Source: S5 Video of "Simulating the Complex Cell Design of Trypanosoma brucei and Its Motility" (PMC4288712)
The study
The authors build a computer model of the parasite Trypanosoma brucei, an elastic spindle-shaped body with an attached flagellum in a simulated fluid, and compare it with high-speed films of live cells.

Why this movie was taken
To compare one live cell with the model when the model's flagellum is driven by bending waves from both ends at once. Left: a bloodstream-form cell (apparently wild-type strain 427) in low-viscosity culture medium, transmitted light, no fluorescent marker, recorded at 500 fps. Arrows were added by hand to follow single wave crests: blue, from the anterior flagellar tip towards the thick posterior end (tip to base); yellow, the reverse (base to tip). Right: the model, red body; the pale line is presumably the flagellum (colours not explained). The thick end is posterior, the thin end anterior. A clock in ms is printed at lower left; playback is labelled 3x slowed in the first frame and 30x slowed in the last, so the speed changes. No scale bar is given.

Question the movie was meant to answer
How do the live cell and the model change shape, orientation and position over time, and how alike are they?

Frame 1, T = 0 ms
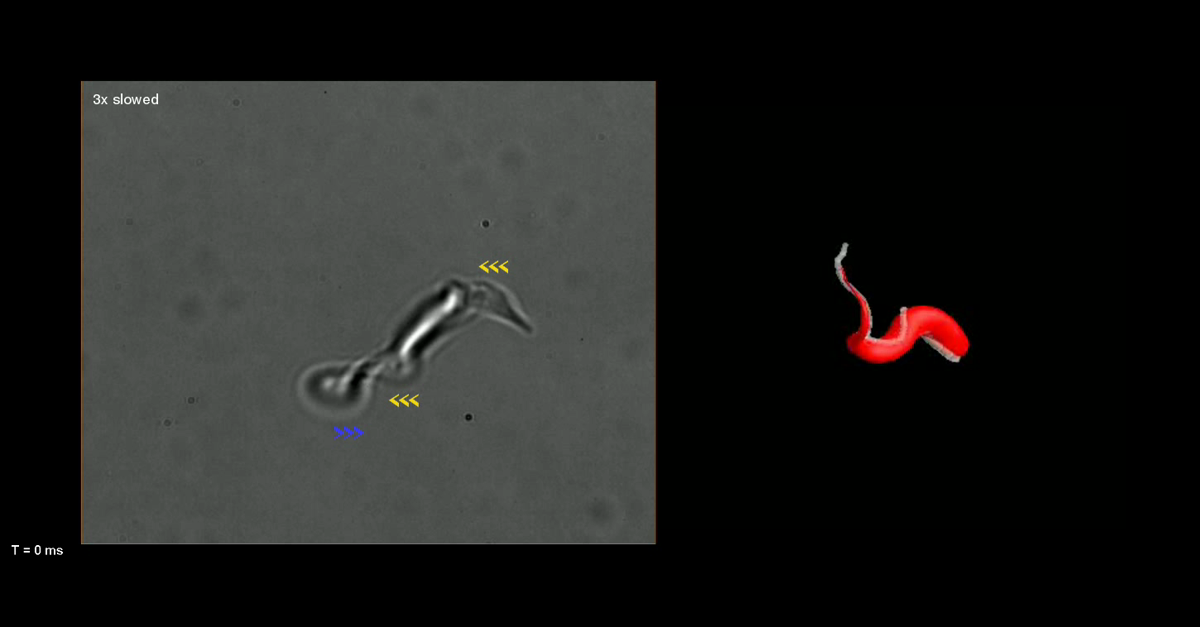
The trypanosome swims by bending its whole body. Its single flagellum emerges from a pocket near the thick posterior end and runs, attached along a partly helical path, to the thin anterior end, where its tip is free. From other work, dynein motors slide the axonemal microtubules to make bends, the paraflagellar rod runs alongside, and the attachment zone passes the force to a body stiffened by a microtubule corset but still elastic. Tip-to-base waves normally drive swimming with the flagellar tip leading, while base-to-tip waves are linked to reversal and tumbling. At this scale viscosity dominates, so opposing waves should largely cancel propulsion and favour reshaping or turning. The experiment asks whether driving both ends is enough to reproduce this in the model.

At 0 ms the live cell is already strongly bent: its posterior end is hooked, its midbody fairly straight, and its anterior part curled, probably partly out of the focal plane. The authors mark one tip-to-base crest anteriorly and two base-to-tip crests farther back, though a single frame cannot confirm their travel. The model holds a comparable S-shaped bend, its flagellum crossing the body surface and projecting beyond the thin anterior end, but the two shapes do not match bend for bend.

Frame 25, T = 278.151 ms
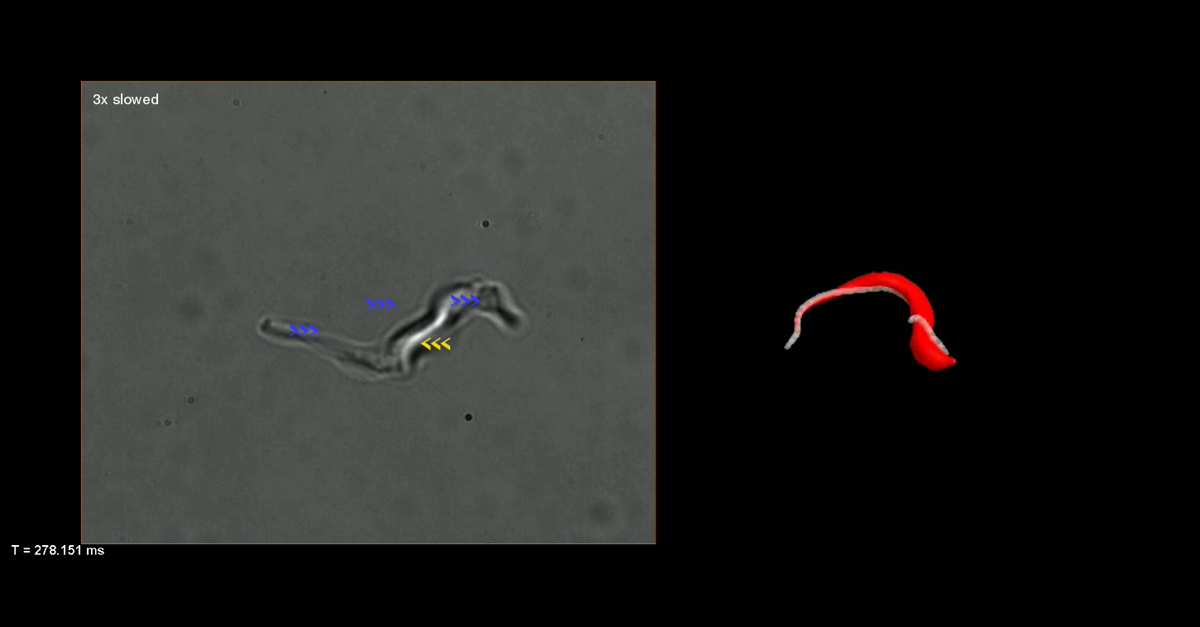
Waves travelling from both ends are now reshaping the trypanosome without carrying it anywhere: against the fixed debris, its posterior end ends close to where it started while its curled anterior part unrolls, stretches out and tilts. The marked crests support true bidirectional travel. New tip-to-base crests are marked near the anterior tip about every 90 ms; the two oldest reach the posterior region, while the next is at the midbody and the newest is still in the anterior part. The leading base-to-tip crest ran out to the anterior part by about 140 ms, whereas the one behind it crept along the posterior body at roughly two-fifths of that speed, probably because the thick, microtubule-stiffened posterior bends less easily and meets more drag. Opposing marked crests pass each other, though hand tracking cannot tell superposed bends from separate ones; overlapping opposed waves have been described in other cells of this kind (PMC3499580). By the end only one base-to-tip crest is marked against three opposing.

The model also reshapes more than it travels, but more drastically: it straightens, then arches, its flagellar tip swinging across the body axis. The shifting flagellar course suggests rolling. The live posterior hook persists instead.

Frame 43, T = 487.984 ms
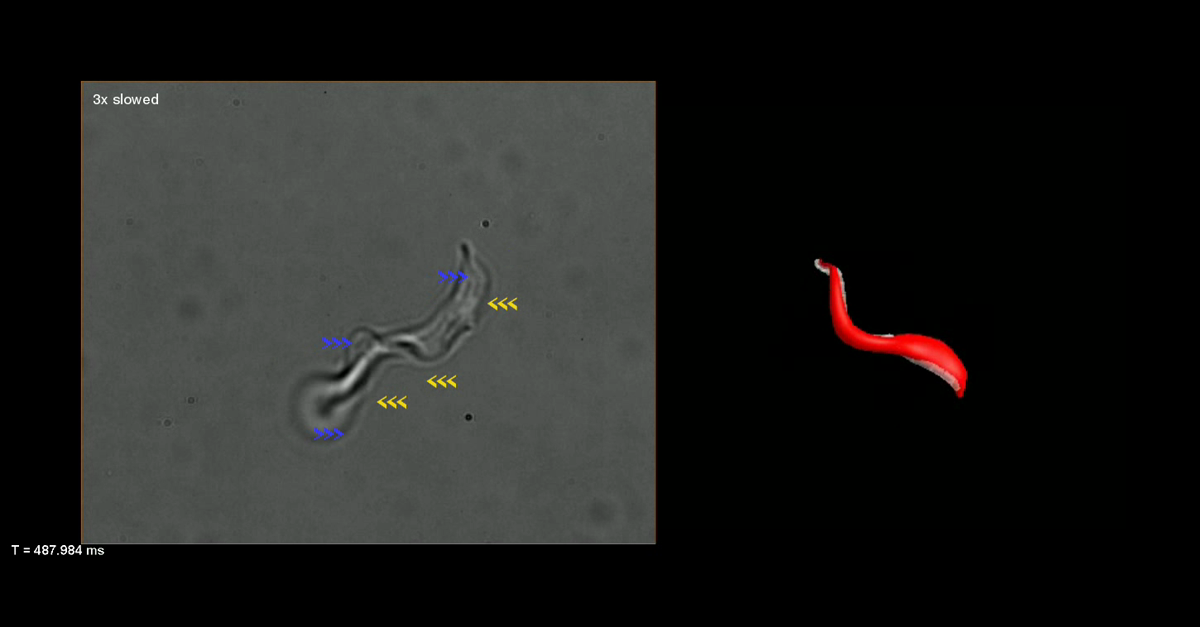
The trypanosome is now turning and apparently rolling on the spot. This fits earlier work in which base-to-tip beats interrupting tip-to-base ones rotate the cell across its long axis and interrupt directional motion (PMC3499580). Its midbody stays near the same debris while its long axis tilts steeply. The anterior part repeatedly curls, whips out sideways and leaves focus, and the posterior tip swings end-on, then comes back pointing the opposite way, so the hook I called persistent has been reoriented.

The tip adds a marked crest roughly every 70 ms, and these still travel to the posterior. Base-to-tip crests appear about half as often and move at roughly a third of that speed; none reaches the tip. The older one still creeps once in the midbody, which weakens my stiff-posterior explanation; the opposing waves may be holding it back, though body rotation blurs these speeds.

The model closes into a C, then opens into an S as its flagellum shifts around the body, again suggesting rolling. It also stays roughly in place, but its axis tilts in the opposite sense, so the likeness lies in behaviour rather than matching shapes.

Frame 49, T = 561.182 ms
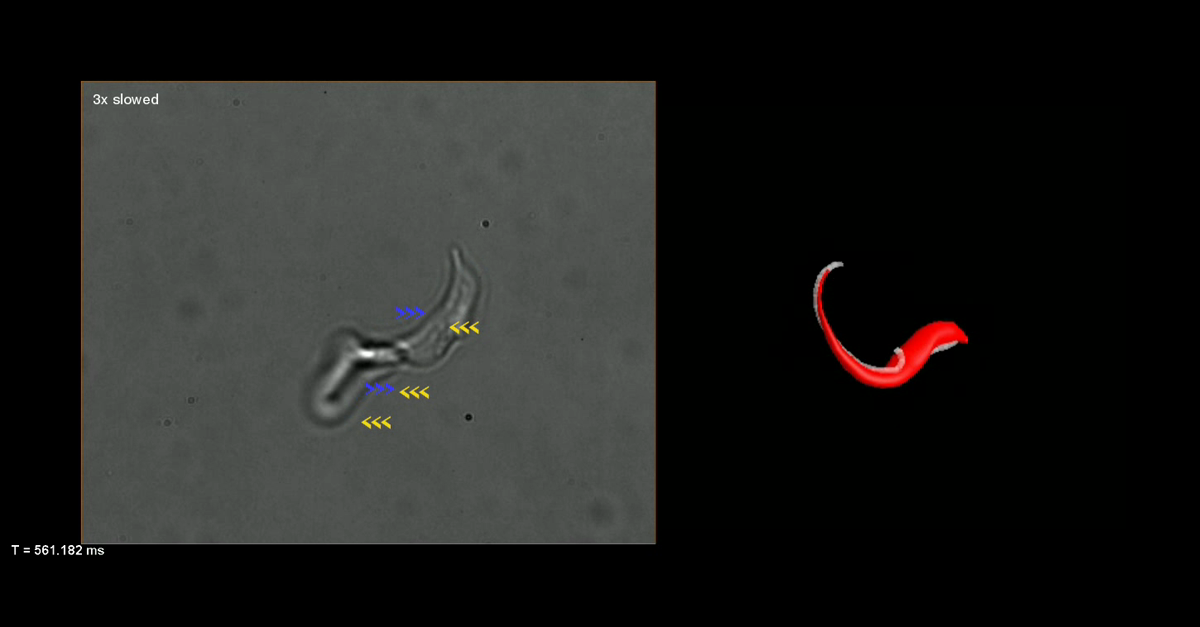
The trypanosome now bends more than it turns. Its posterior half keeps almost the same position and tilt, while its out-of-focus anterior part, seen nearly end-on at first, comes round into a blunt rod joined to the midbody by a sharp elbow. That suggests the anterior part swings back toward the focal plane, with the bend probably concentrated where the body tapers and resists least.

One tip-to-base crest runs off the posterior end by about 520 ms, and the two behind it keep advancing. The more anterior one passes the leading base-to-tip crest, which continues more slowly. No new crest is marked at either end, so base-to-tip crests now outnumber the others three to two. The youngest, in the thick posterior, moves fastest of the three, further weakening my stiff-posterior idea.

The model diverges: its posterior end swings upward, its midbody bend deepens, and its tight tip hook opens into a broad arc. The anterior counter-bend fades within the last 15 ms, perhaps through merging bends or rolling.

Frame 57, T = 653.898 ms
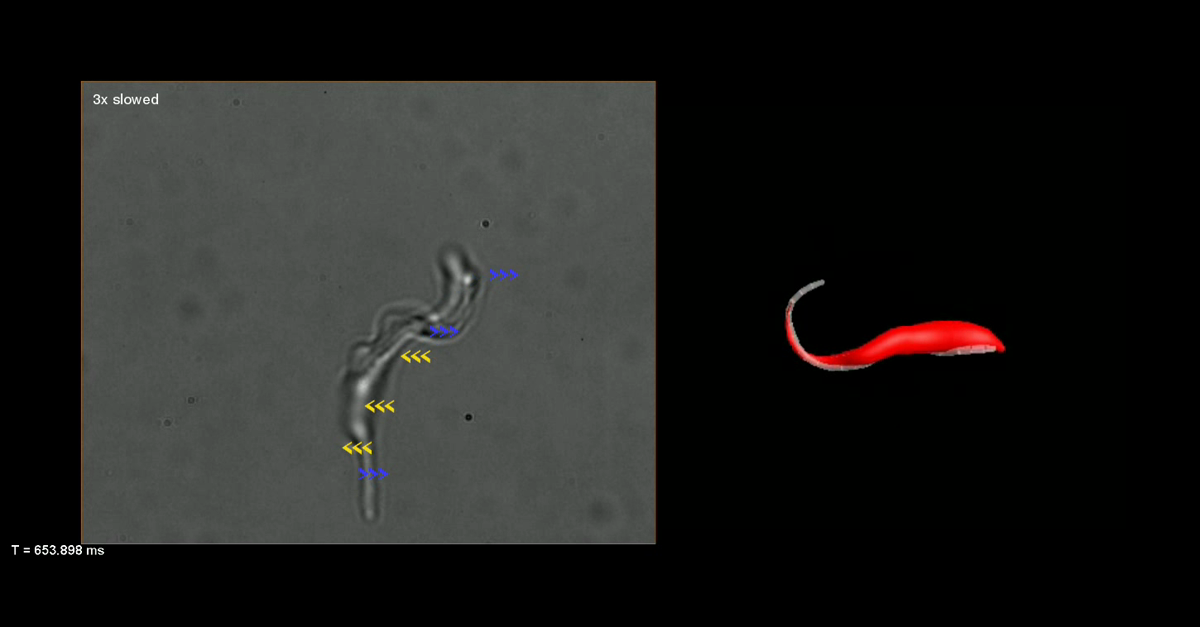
The trypanosome is unfolding about a midbody that holds its place. Until about 595 ms its posterior half barely changes, while the blunt anterior rod lengthens into a slender process. This supports my reading that it was foreshortened and swinging back into focus, so part of the sharp elbow was probably projection. The elbow then softens.

After a gap of about 150 ms, longer than the earlier 70 to 110 ms intervals, the tip gets a new marked crest at 615 ms as it hooks, then straightens. Tip initiation therefore looks irregular. The two older tip-to-base crests each pass the youngest base-to-tip crest, and the leading one reaches the posterior end as that end turns blunt and defocused, probably bending or rolling out of plane. Base-to-tip crests remain slower, the youngest still fastest.

The model also lengthens at both ends: its body flattens and its flagellum shifts sides, suggesting rolling. But its tip reverse-bends, then hooks again, whereas the live tip ends straight.

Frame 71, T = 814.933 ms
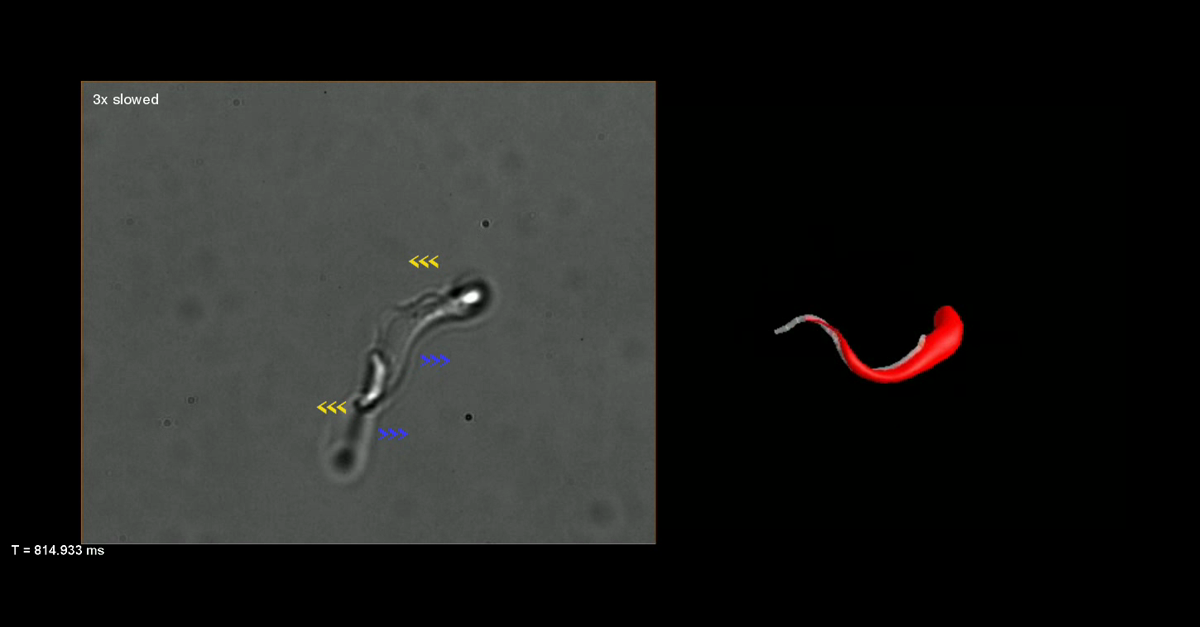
The trypanosome now drives both ends out of the focal plane while its midbody stays put, so opposing waves still bend and probably roll it without producing net travel. The anterior process shortens into a hook, swings aside, then shortens and re-extends out of focus. The posterior becomes a compact, near end-on body, probably tilted along the viewing axis.

Wave initiation has thinned at both ends: the flagellar tip gains a marked crest at about 747 ms, about 130 ms after the last, and the base gains its first for about 340 ms only at the end. Two older base-to-tip marks vanish before the tip, perhaps damped or merely lost to defocus. The youngest advances at roughly three-quarters of the opposing projected speed and is passed, so my one-third ratio is not general.

The model's tip unhooks and its body flattens; then, within the last 25 ms, its posterior curls toward end-on above a deep U. That resembles the live posterior, but the model's anterior stays extended in view.

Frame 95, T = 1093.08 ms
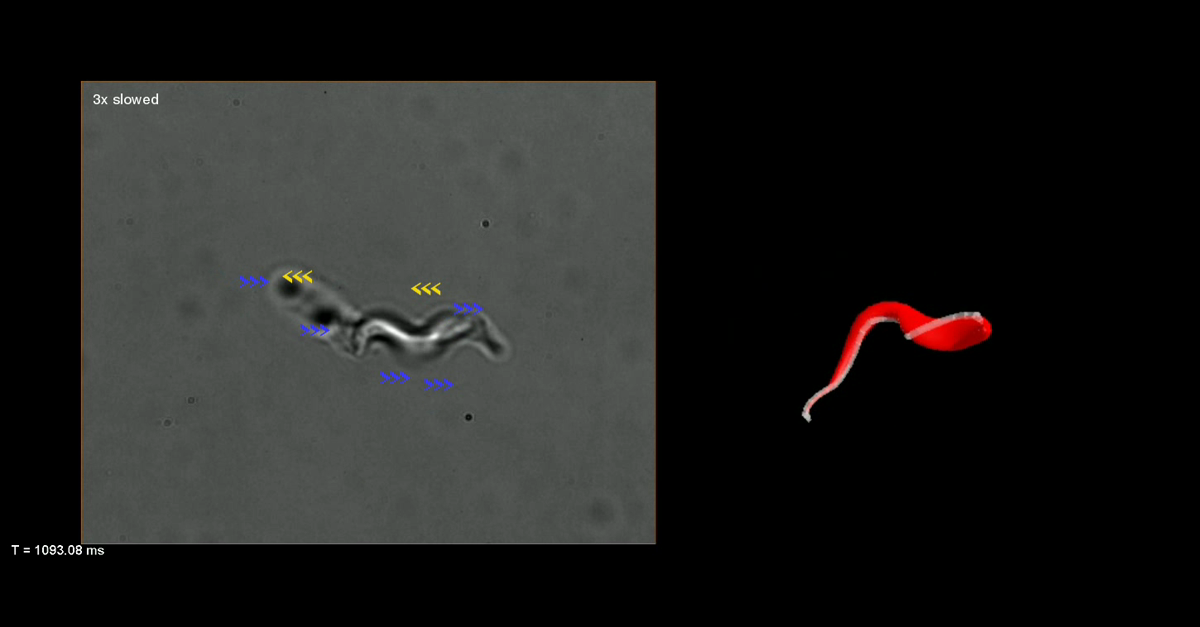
The trypanosome's flagellar tip has resumed frequent wave initiation. Marked tip-to-base crests join every 45 to 75 ms from about 839 ms, without a clear gap, so the earlier thinning was a temporary lapse. Base-to-tip initiation stays rare, with one new crest at 1015 ms, 200 ms after the last. That earlier crest crosses the whole cell against several opposing ones and comes close to the anterior end, so base waves are not always damped midway.

The bending appears mainly as an anterior sweep. The out-of-focus anterior part hooks under, whips round and stretches out on the opposite side by 1000 ms, then foreshortens. The posterior unfolds from end-on early and holds a broad arch, which breaks into shorter bends by the end. The cell's centre shifts by only about an eighth of its length, partly because the anterior part swings over, despite five tip-to-base crests against two, so crest number alone does not predict thrust.

The model's U deepens, its body foreshortens sharply near 1049 ms, then reopens as an arch with its flagellum crossing the posterior surface, suggesting rolling. Its anterior ends tilted oppositely.

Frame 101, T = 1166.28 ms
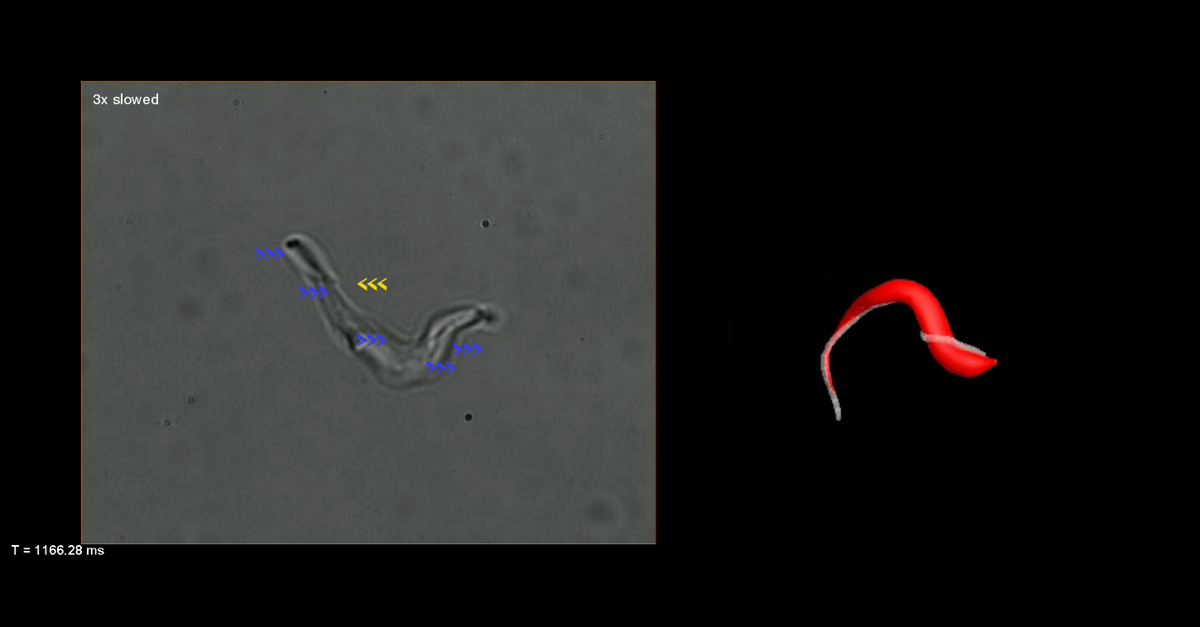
The trypanosome smooths several short bends into one broad trough while its anterior part swings back into view, still with little net travel. The foreshortened anterior part shrinks until 1117 ms, then a slender process emerges by 1127 ms and extends fully by 1142 ms; such a fast change is probably out-of-plane rotation plus unbending. The posterior tip turns from pointing down to pointing slightly up.

The flagellar tip gains one marked crest by 1142 ms as an older one leaves the posterior; the base gains none. The leading base-to-tip crest passes an opposing crest and loses its mark near the anterior end by 1152 ms, probably having run out there. The remaining one now about matches the anterior tip-to-base crests in projected speed. Those crests advance more slowly toward the posterior, which partly revives my stiff-posterior idea, though tilt could also shorten their path.

The model simplifies too: its anterior counter-bend relaxes into a wider arch, while its posterior dips and the flagellum shifts toward the body edge, suggesting rolling. Its curve is roughly inverted relative to the live cell's.

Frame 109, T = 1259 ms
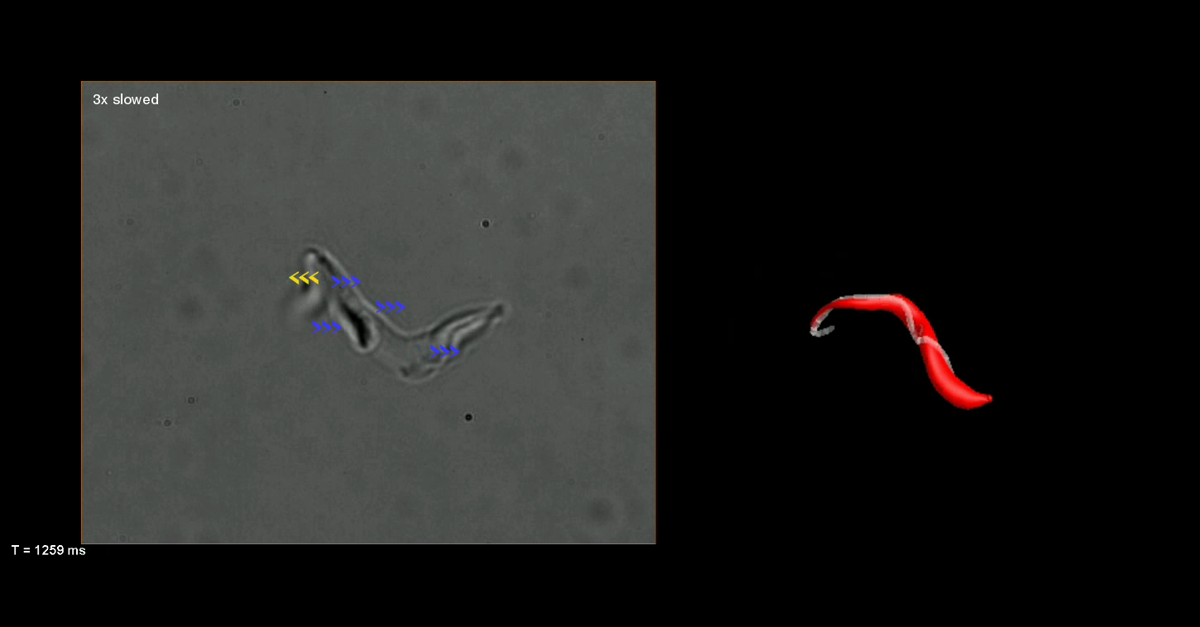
The trypanosome concentrates its bending in the anterior part while its posterior half barely moves, so opposing waves still produce little net travel. The anterior process foreshortens by 1200 ms and breaks into tight, strongly defocused bends by 1220 ms. A blurred tip re-extends by 1244 ms, then folds back into a hook. This is probably bending through the focal plane combined with rolling, in the slender region that resists least.

The lone base-to-tip crest passes two opposing crests and stays marked at the anterior fold, while the base adds none. Its projected speed is close to theirs, and only the most posterior tip-to-base crest lags modestly, so posterior stiffness has at most a small effect here. Two crests leave the posterior, but the tip gains one only by 1259 ms, at least 100 ms after the last, so initiation has slowed again.

The model's tip also reverse-bends and hooks back, and its flagellum changes sides, suggesting rolling. The anterior likeness is closer now, but its posterior still points down, opposite to the live cell's.

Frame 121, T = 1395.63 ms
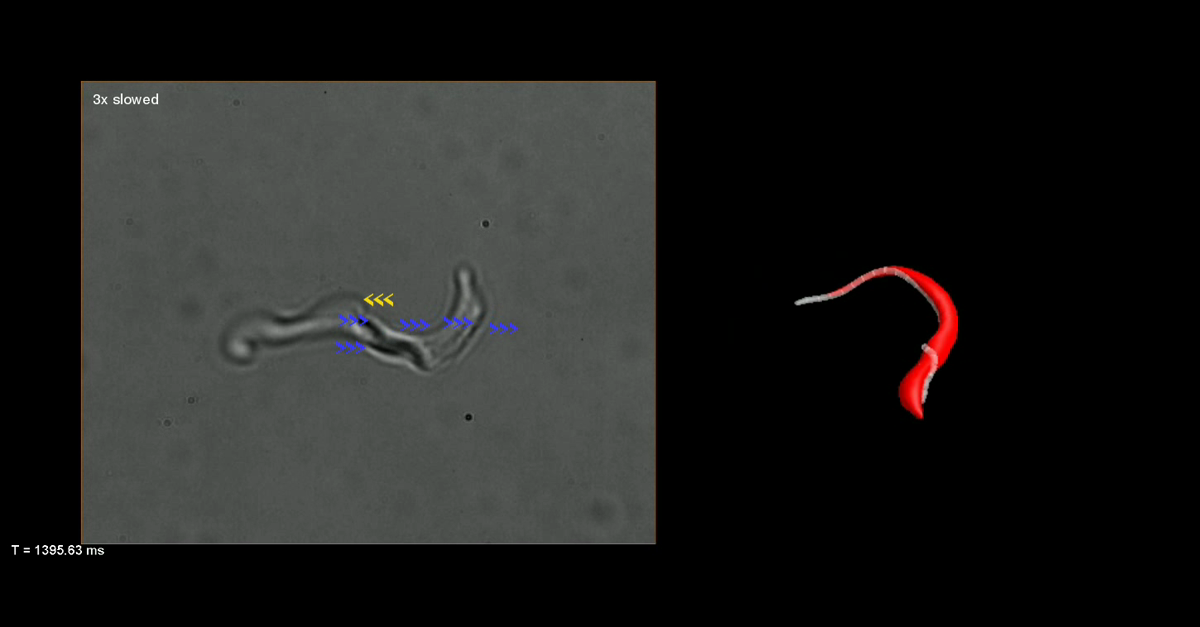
The trypanosome's flagellar tip has regained the lead in wave initiation, and the cell unfolds its anterior part while its midbody stays put. The tip gains marked crests by 1327 and 1371 ms, whereas the base gains one, at 1269 ms. Together with those first marked near 815 and 1015 ms, this suggests a slow base rhythm of roughly 230 ms, beside irregular tip firing.

The older base-to-tip crest loses its mark near the anterior end by 1327 ms, probably having run out. The new one passes four opposing crests at nearly their speed, even in the thick posterior, which again argues against stiffness slowing it much. The anterior part unfolds, loops out of focus by 1352 ms, then straightens, while the posterior end swings steeply upward. Five crests now oppose one, yet there is still no clear net travel.

The model's tip hook also opens and its anterior end extends, but its arch tightens, then widens. Its posterior foreshortens by 1327 ms, probably by tilting, then turns steeply downward, roughly mirroring the live cell.

